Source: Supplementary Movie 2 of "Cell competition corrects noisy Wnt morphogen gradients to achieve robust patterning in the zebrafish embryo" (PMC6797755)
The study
The authors image Wnt/β-catenin signalling, which is graded along the head-to-tail axis of early zebrafish embryos, and ask how cells whose signalling level does not match their neighbours behave and whether this affects patterning.

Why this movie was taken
It is part of the basic description of unmanipulated development, with no Wnt regulator introduced. The embryo was injected with mRNA for two proteins: VC3Ai, a biosensor that fluoresces when executioner caspases are active (green, labelled "Caspase active cells"), and membrane-tagged mKO2, which outlines cells (magenta, labelled "Cell membrane"). Wnt activity itself is not shown. Single panel, 3D projection of one living embryo, from 7 to 10 h post-fertilization, one image every 1.2 min, played at 15 frames/s; no clock is printed. Some file frames are repeats. Scale bar 100 µm. The embryo's orientation is not stated.

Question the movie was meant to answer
Is caspase activity seen in the embryo during this period and, if so, in which cells, where and when?

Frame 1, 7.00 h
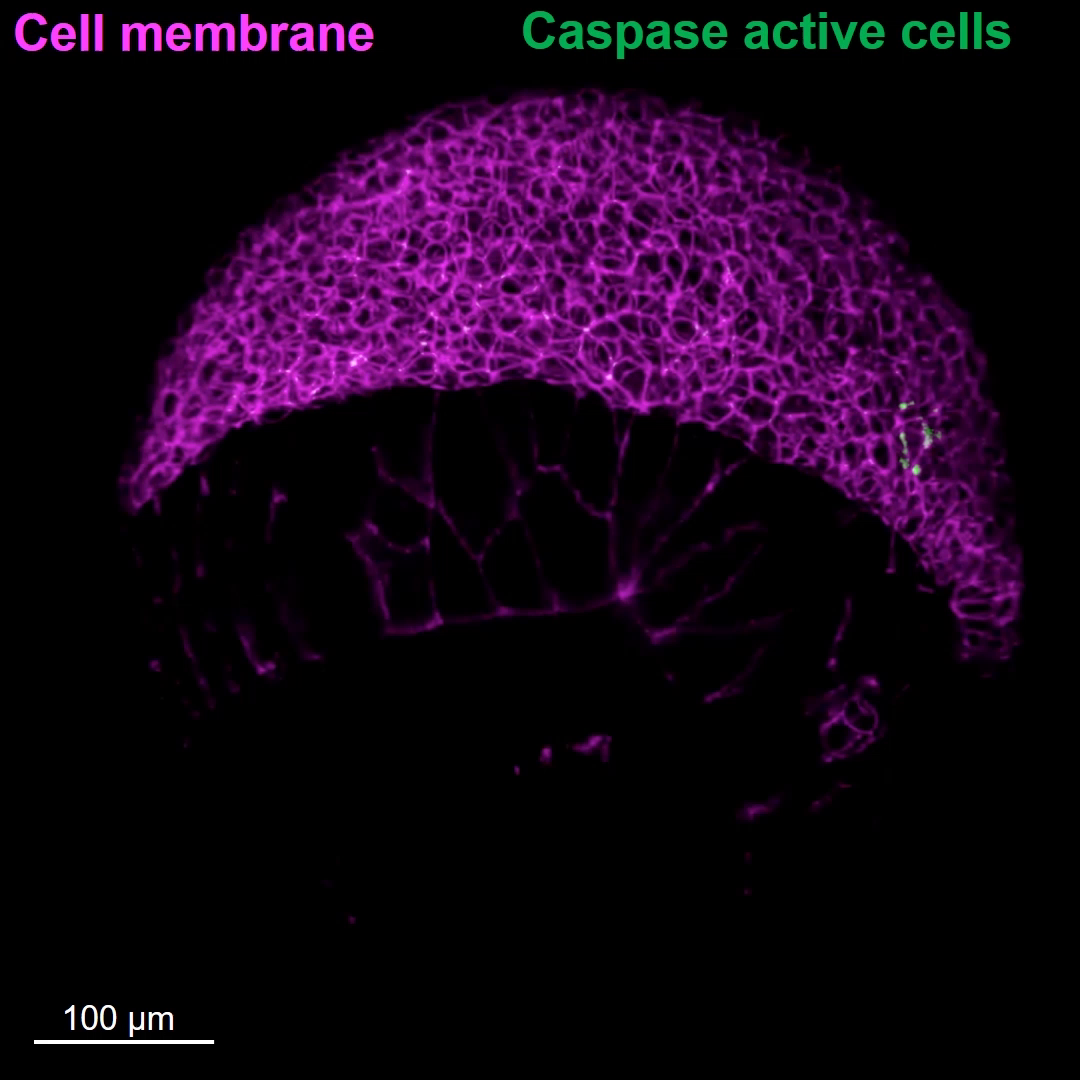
The embryo is in mid-gastrulation. Deep cells, which form the body, crowd into a thick cap that is spreading over the yolk toward the vegetal pole, while also internalizing at the margin and converging dorsally, as is known for this stage. Over them lies the enveloping layer, a thin epithelium. Its cells probably make the large, sparse outlines beyond the deep-cell margin, ending in a nearly continuous line that would be the layer's leading edge. A few small rounded cells sit ahead of the deep cells on one side; they could be dorsal forerunner cells, but the orientation is unknown.

Wnt/β-catenin signalling is graded along this tissue's future head-to-tail axis, and the study asks what happens to cells that mismatch their neighbours. This movie asks whether cells die in normal development. VC3Ai becomes fluorescent when executioner caspases cleave it, so the signal marks cells that have activated those proteases, including debris left afterwards.

At 7 h almost every cell is VC3Ai-negative and the membrane mesh is intact. One patch, about 20 by 40 µm, near the deep-cell margin holds several bright specks. Their broken form suggests one or a few cells already fragmenting by apoptosis, so activation probably began before filming. One frame cannot show the cause.

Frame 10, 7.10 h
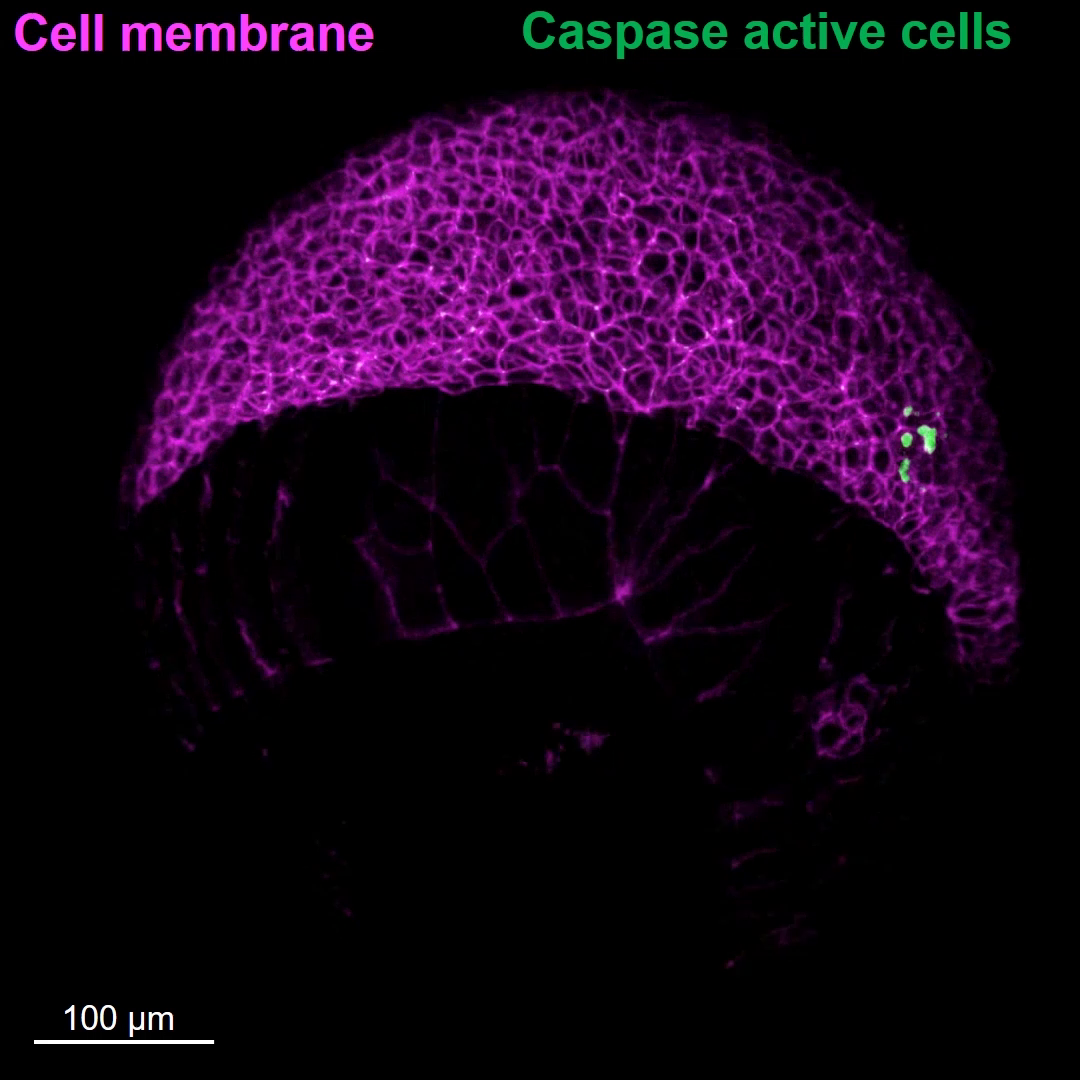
The apoptotic cluster near the deep-cell margin is becoming more strongly VC3Ai-positive. Over about 6 min its thin specks brighten steadily and fill out into several compact bodies, the largest about 10 by 15 µm and the others smaller, within almost the same patch. This weakens my suggestion of debris alone: executioner caspases are probably still cleaving the biosensor, or newly cleaved biosensor is still becoming fluorescent, while the dying material rounds up. Movement toward a better-imaged depth could add to the rise. Whether this is one cell in pieces or several small dying cells is still unclear.

Activation has not spread. Neighbouring cells remain VC3Ai-negative, and their membrane mesh shows no obvious gap. Elsewhere, deep cells change shape and shift among their neighbours within minutes, as expected of motile gastrula cells, while the deep-cell margin makes no clear advance. With Wnt activity unseen, the cause of death remains open.

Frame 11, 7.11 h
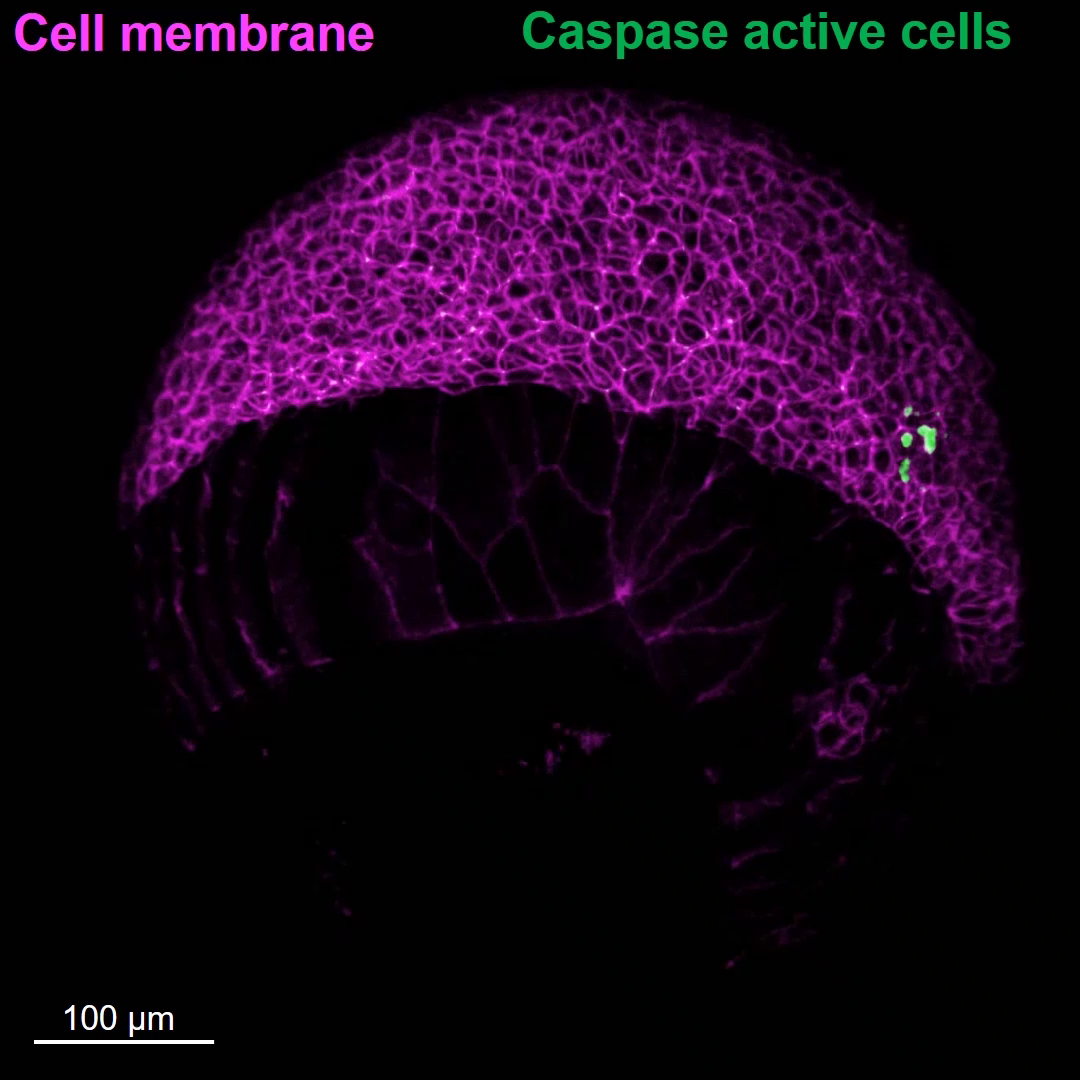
Neither the dying cluster nor the tissue around it visibly changes over this interval of about half a minute. The same VC3Ai-positive bodies keep their sizes and places near the deep-cell margin, no other cell becomes positive, and the deep cells and enveloping-layer borders keep their arrangement. Membranes look slightly crisper throughout, which is not a cell response. Because the interval is shorter than the imaging step and the file contains repeats, this may be the same time point shown twice, so it does not show that caspase activation or epiboly has paused.

The enveloping layer does show one informative feature: several cell borders fan out from a single bright point on its presumed leading edge. In other work, some marginal cells narrow their leading side and leave the edge as its circumference shrinks. That is a possible explanation here, but no narrowing is visible yet.

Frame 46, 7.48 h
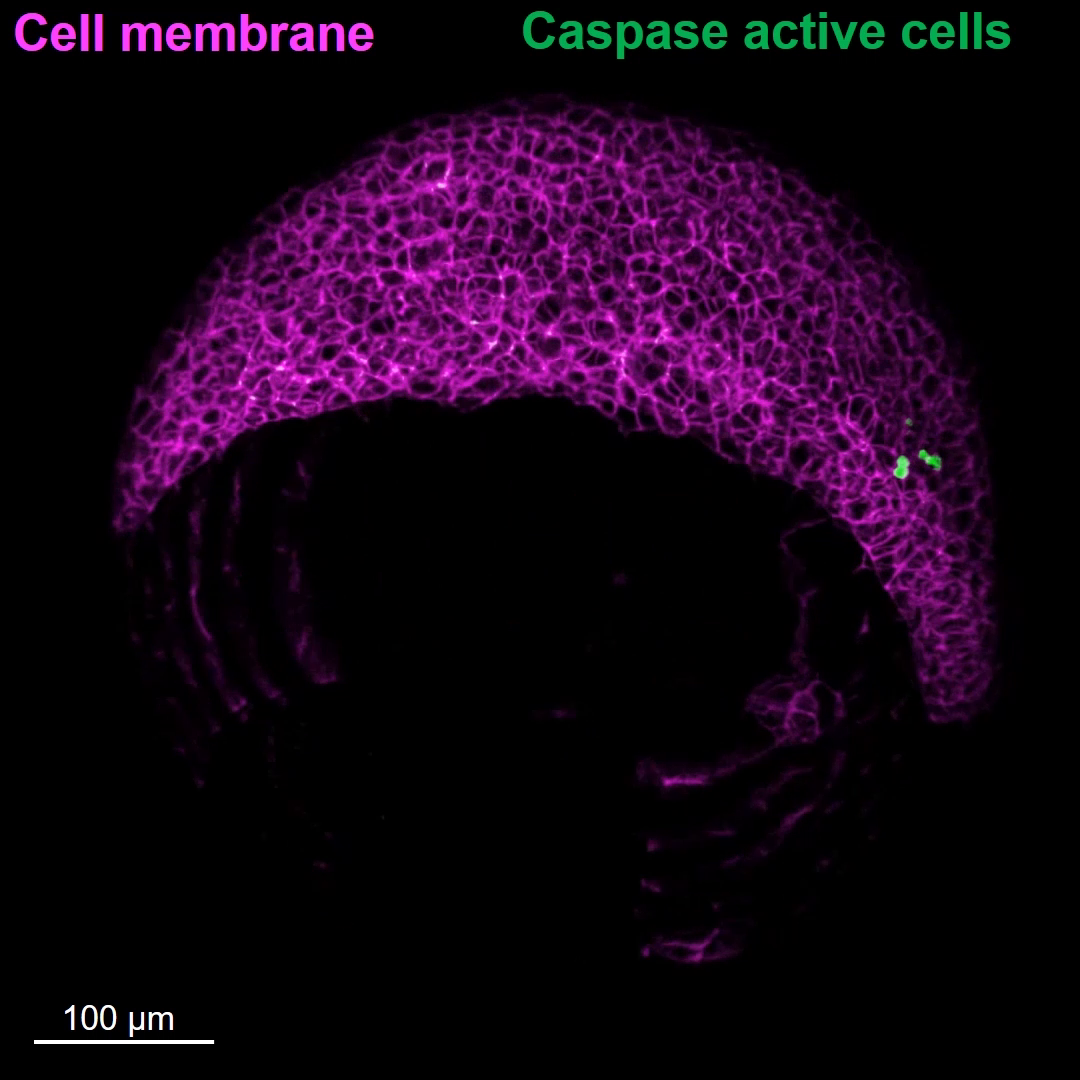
The dying cell or cells are now breaking apart, while caspase activation stays confined to the same site. One piece leaves the vegetal side by 7.20 h and travels about 30 µm to the deep-cell margin in roughly 10 min, dimming until it is gone; meanwhile the VC3Ai-positive material left behind draws together into two compact groups. Near the end, the rounder of these divides into beads. This fits apoptotic bodies being shed. Migrating neighbours may have carried the escaped piece, or an enveloping-layer cell may have engulfed it, as that epithelium does in other zebrafish work (PMC13522565); loss from the imaged depth could equally explain its disappearance.

No other cell becomes positive, and the surrounding membrane mesh remains closed. The deep-cell margin advances only slightly. The enveloping-layer borders ahead of it fade where the fan was, most likely by leaving the imaged depth, since they persist at the sides, so narrowing there cannot be tested. The possible forerunner cells stay clustered ahead of the deep cells, which suits that identity without proving it.

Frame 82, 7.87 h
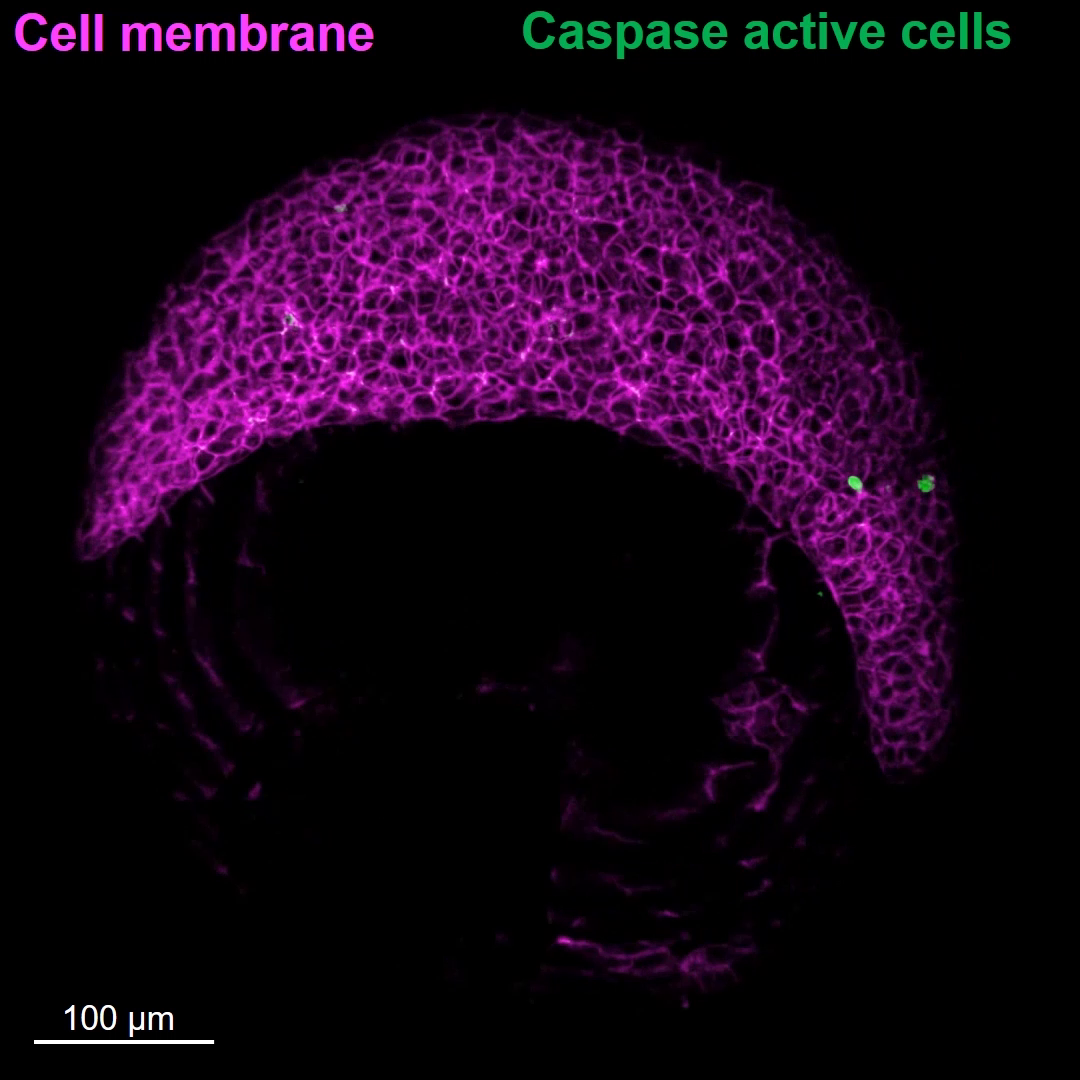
The dying material is still being cut up and dispersed. The two VC3Ai-positive groups keep changing between beaded and compact forms and stay 22–24 µm apart until 7.83 h. The one nearer the margin then draws out a point, shrinks, and re-forms nearly 40 µm from its partner within about 3 min, leaving a dim remnant behind. Such a late, fast step suggests neighbouring cells are moving it. In other zebrafish work, enveloping-layer cells push apoptotic pieces apart and engulf them (PMC13522565), but no protrusion is visible here.

A fragment about 6 µm across reappears at the deep-cell margin where the escaped piece was lost, moves just ahead of it, brightens, then nearly vanishes. It is probably the same piece, so its first disappearance was loss from the imaged depth, not digestion, and this fading may be too.

A faint patch in the cap, over 300 µm away, rises from about 7.80 h; it may be a second activation but is still weak. The deep cells narrow their gap to the possible forerunner cells, consistent with epiboly, although embryo drift contributes. A second bundle of small cells begins to show farther round, also ahead of the margin.

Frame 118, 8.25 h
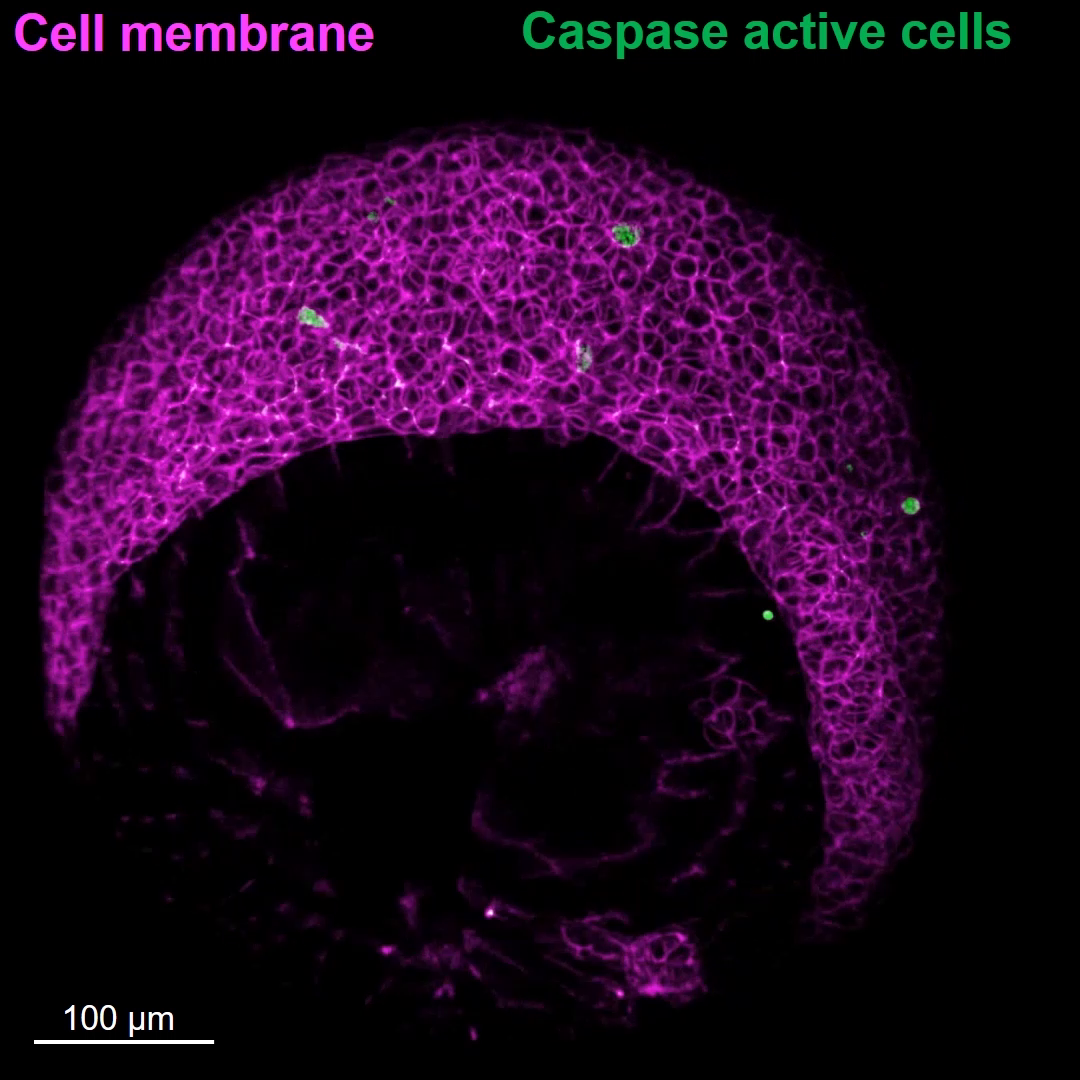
Executioner caspases now appear active in several cells scattered through the deep-cell cap, so activation is no longer confined to one lineage of debris. One cell-sized patch, about 15 µm across, goes from barely detectable at 8.00 h to strong and granular by 8.25 h, some 200 µm from the original cluster, so it is probably a separate death. The site that was faint at 7.87 h strengthens by 8.00 h, stretches and dims near 8.10 h, then becomes clearly positive. A third stays weaker. Membrane and VC3Ai signals overlap there, as expected if dying cells shrink and fold their membranes.

At the original site, one body elongates and fades within about 20 min, while its partner persists as a rounded remnant. The fragment ahead of the margin vanishes from 8.12 to 8.20 h, just while enveloping-layer borders are in view, then returns at full brightness, so that loss was one of imaging depth.

The deep-cell margin becomes visible 75–95 µm farther round both flanks while its near part advances only about 10 µm; probably the far side of a margin that already rings the yolk is coming into view. A second, larger cluster of small cells shows there, another candidate for forerunner cells. The fan of enveloping-layer borders reappears, one leading cell having an edge about 75 µm wide, and then fades again to a membrane tuft at its hub.

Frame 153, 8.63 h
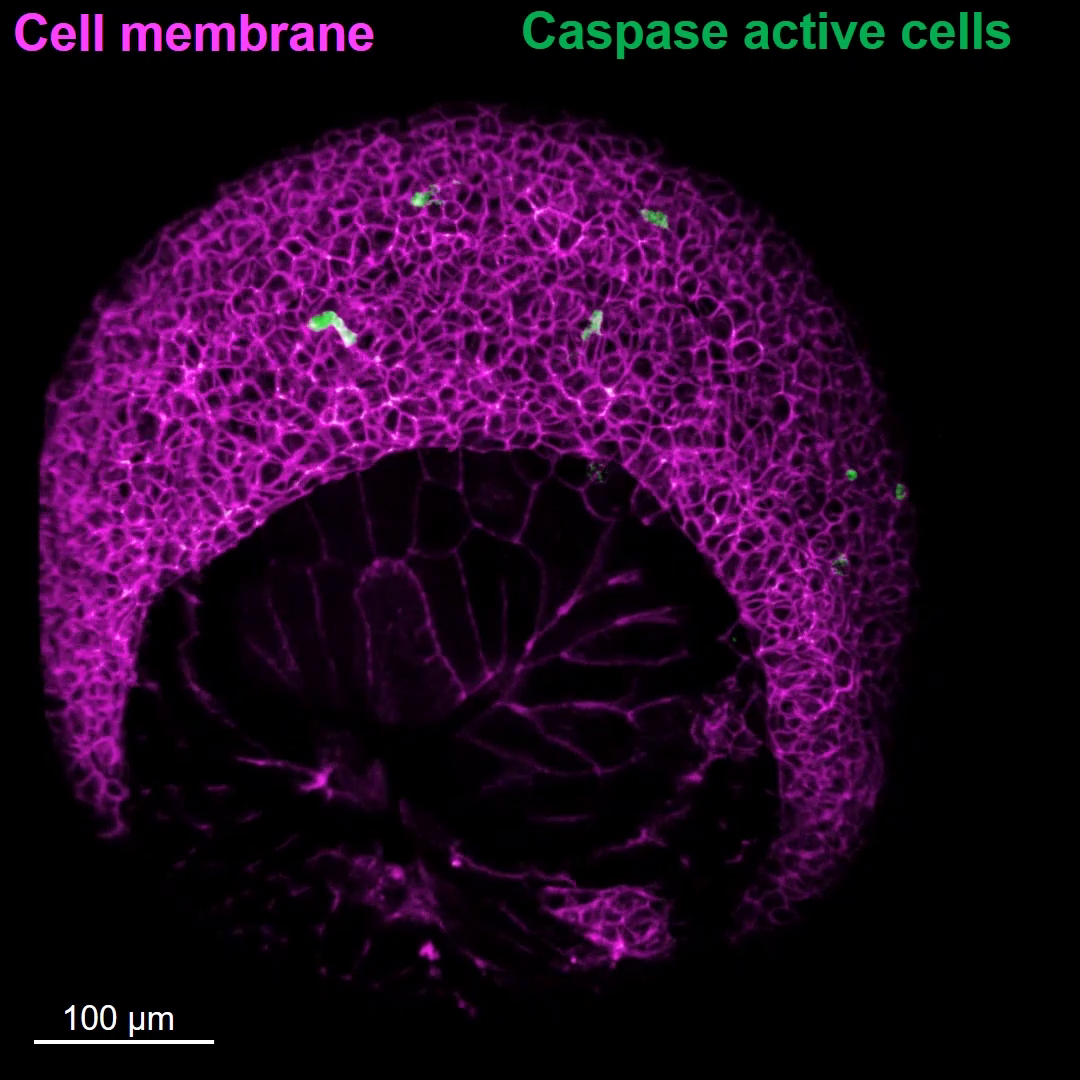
Caspase-positive deep cells now persist or reappear at several separate sites, supporting sporadic apoptosis rather than one spreading focus. A barely positive site toward the animal side becomes clear by 8.50 h, then bright with a granular tail, as expected of a fragmenting cell. Beside older, dimming debris, a strong smooth body appears between 8.50 and 8.56 h and enlarges; it may be a newly activated neighbour, or dying material returning to the imaged depth. About 30 µm from the weak third site, another body appears by 8.41 h and strengthens. The first large patch and the original site's bodies dim and recover, so their flicker is probably not caspases switching off and on. The small fragment ahead of the margin is lost by 8.45 h, again as enveloping-layer borders come into view, so depth is a better explanation than clearance.

The opening bounded by the deep cells narrows by roughly 40 µm while their mesh stays closed, consistent with continuing epiboly despite scattered deaths. The enveloping-layer cells are long along the direction of spreading and taper vegetally. One of them, probably the cell measured earlier, has its leading edge shorten from about 63 µm at 8.40 h to about 50 µm at 8.62 h, so narrowing of the leading side is now seen directly. The smaller, earlier cluster of possible forerunner cells meets the advancing deep-cell margin.

